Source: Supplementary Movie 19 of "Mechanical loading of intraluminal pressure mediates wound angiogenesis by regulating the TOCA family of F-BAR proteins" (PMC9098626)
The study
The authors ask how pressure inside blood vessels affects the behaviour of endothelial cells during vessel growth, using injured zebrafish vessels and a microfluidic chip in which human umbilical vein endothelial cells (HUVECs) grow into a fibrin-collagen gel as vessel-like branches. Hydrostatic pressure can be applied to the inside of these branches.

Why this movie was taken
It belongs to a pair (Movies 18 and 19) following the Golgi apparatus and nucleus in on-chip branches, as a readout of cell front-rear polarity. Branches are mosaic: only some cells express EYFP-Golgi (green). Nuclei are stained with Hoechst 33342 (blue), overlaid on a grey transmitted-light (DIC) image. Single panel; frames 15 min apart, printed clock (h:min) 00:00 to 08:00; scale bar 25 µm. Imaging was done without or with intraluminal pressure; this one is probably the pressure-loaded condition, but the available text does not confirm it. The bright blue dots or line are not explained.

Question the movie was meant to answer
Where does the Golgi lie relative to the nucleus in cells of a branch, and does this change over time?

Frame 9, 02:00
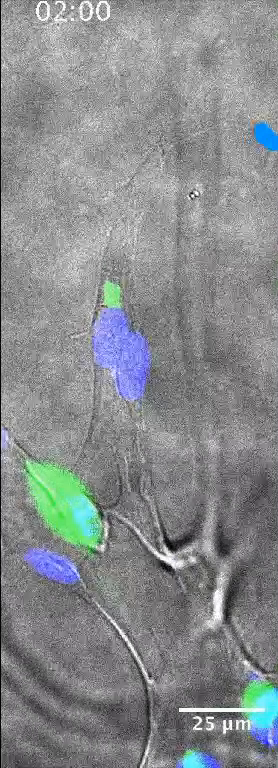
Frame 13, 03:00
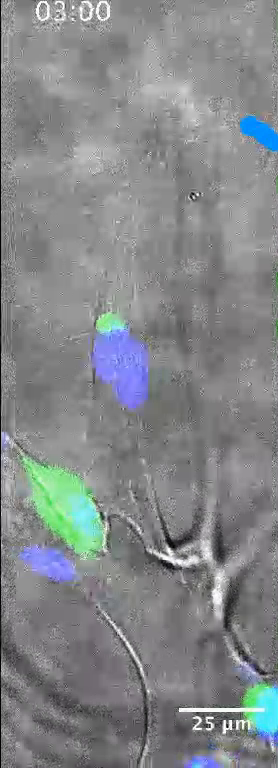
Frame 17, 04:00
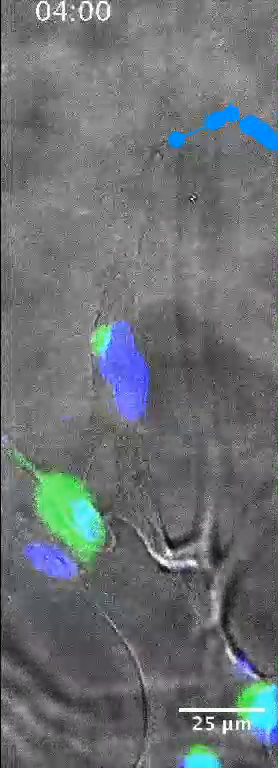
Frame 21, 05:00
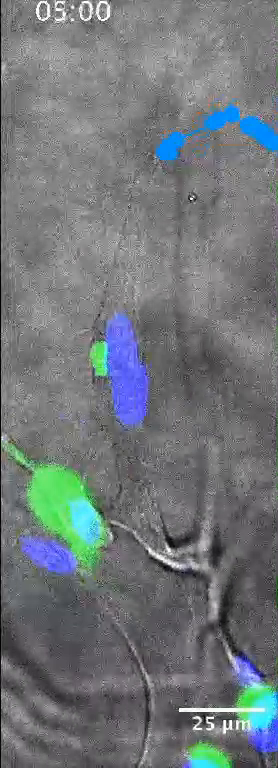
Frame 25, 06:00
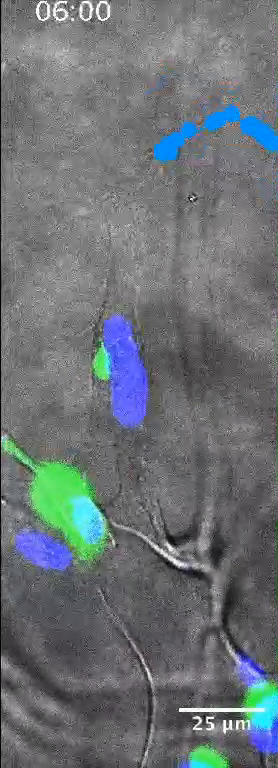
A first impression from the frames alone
The Golgi moves to the flank where a lateral process already stood, so polarity may be redirected rather than lost. Seen: a fine sideways process leaves the nuclear flank at one level from the first frames until about 02:45. The EYFP-Golgi then swings to that same flank, passes close to that level, and sits there again at 08:00, when sideways processes are visible. Known: in migrating cells the Golgi often orients toward an active protrusion. Inference: as the forward process fails, the cell may reorient its secretory axis toward a lateral protrusion or future side branch. Scoring only ahead or behind would miss this. The notes describe the spike and the Golgi turn but do not link them.

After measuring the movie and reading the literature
Golgi passes a side spike; redirection not supported
In the one cell filmed, the Golgi slid back along the left side of the sprout under pressure and past a thin side spike, but that spike was already there through most of the earlier pressure-free movie, when the Golgi had passed it going forward on the same side, so the spike is unlikely to explain the turn.

What could not be tested comes first: this is one cell in one branch, filmed in 2D, and the identity and owner of the side process are unknown.

The movement is real. The EYFP-Golgi starts ahead of two overlapping nuclei, holds for about 75 minutes, slides back about 26 µm along the left wall, and returns about 6 µm by 08:00. A thin side process stands on that wall. It outlasts what the first reader saw, since it is clear again at the end. Automatic detection puts it at the same level in 25 of 33 frames. A gel control can reach 22 of 33 at some other level, so I rely also on direct views and on Movie 18, where it is found in 43 of 46 frames against at most 22 in controls.

Movie 18 is the decisive comparison. It shows the same branch before pressure. The process is there from frame 1, with the Golgi 23 µm behind. The Golgi then moves forward on the same left flank, passes the process without slowing and goes about 16 µm beyond. Under pressure it retraces that path and overshoots the process by 10 µm. A structure crossed in both directions, and not seen to grow, is a poor candidate for a new polarity target.

Some measurements lean the other way. On its way back the Golgi slows from 7.8 to 4.4 pixels per frame as it reaches the process. It stays at 4.4 beyond it, and its time at that level is ordinary (36% of levels have as much). The nuclei begin at the same level, so slowing may reflect squeezing past them (inference). The Golgi also lies up to 3 µm further left than on the forward pass, and by 08:00 its front edge has reached the process root. A weak pull is not excluded.

The choice of flank has a simpler account: the Golgi already ran on the left, beside a neighbouring nucleus on the right (confinement is inferred).

The authors show this cell in Supplementary Fig. 9c and read it as pressure-induced retraction with loss of polarized Golgi positioning. Their angle histograms cover lateral positions and are near-random after 24 h, but do not score protrusions. Pressured branches in Supplementary Fig. 10a seem to carry many side spikes, so a spike near a nucleus may be common (inference). Protrusion-directed Golgi turning is known in RPE1 cells and forward-backward cell movement in sprouts is known.

Sound observation, unsupported interpretation, low interest.

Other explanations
1. Redirection toward the lateral process (first reader), about 10%. For: same flank, slowing on arrival, partial return with the front edge at the root by 08:00. Against: no pause distinct from the following stretch, 10 µm overshoot, prior forward passage without slowing, process old and not growing.
2. Backward repolarization or U-turn of the cell as the tip retracts, about 14%. For: rearward movement in the lab frame; forward-backward movement is known in sprouts (PMC6594931). Against: the Golgi never gets wholly behind both nuclei and comes partly forward again.
3. Purely nuclear rearrangement with a passive Golgi, about 5%. For: the blob goes from side by side to end to end (length 86 to 125 px). Against: the Golgi moves 26 µm in the lab frame while the blob top moves under 7 µm.
4. Drift or compression artefact, about 1%. The embedded dot moves by less than 2 µm. Compression may explain missed detections, not the Golgi path.

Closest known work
PMC9098626 (source, opened): same cell and Golgi displacement, read as loss of polarity; no link to a lateral process.
PMC8963884 (nearest mechanism; opened, passages): in RPE1 cells, local Cdc42 activation at 90° reorients the nucleus-Golgi axis in about 3 h (19 cells), and protrusion precedes trafficking by about 20 min. Differs: 2D, an induced active protrusion and stable alignment; here a static process passed by.
PMC6594931 (opened, passages): endothelial overtaking and U-turns in sprouts; Golgi and pressure not in the passages returned.
PMC5898915 (opened, passages): Golgi polarity in HUVEC sprouts needs CAMSAP2; in 2D, Golgi position does not directly dictate lamella orientation.
PMC4895482 (abstract only): live endothelial Golgi polarity in zebrafish is dynamic and reversible with flow.
Left as new: only the detail that this Golgi used one flank in both directions past an old process; nothing new in principle.

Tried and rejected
Process detection fails in frames 14-15, 17 and 22-25, and four-frame averages do not rescue it, so disappearance is not claimed. Separating the two nuclei by intensity failed (saturated overlay); nucleus identity rests on Movie 18 and the authors' asterisks. My earlier wording that Golgi speed at the process matched neighbouring frames was too simple: it is slower than before the process and equal to after it. Whether that slowing comes from the process or from meeting the nuclei cannot be separated, as both lie at the same level. Movie 18's clock runs to 11:15 although its legend says 10 h, so the exact time of pressure onset is uncertain.

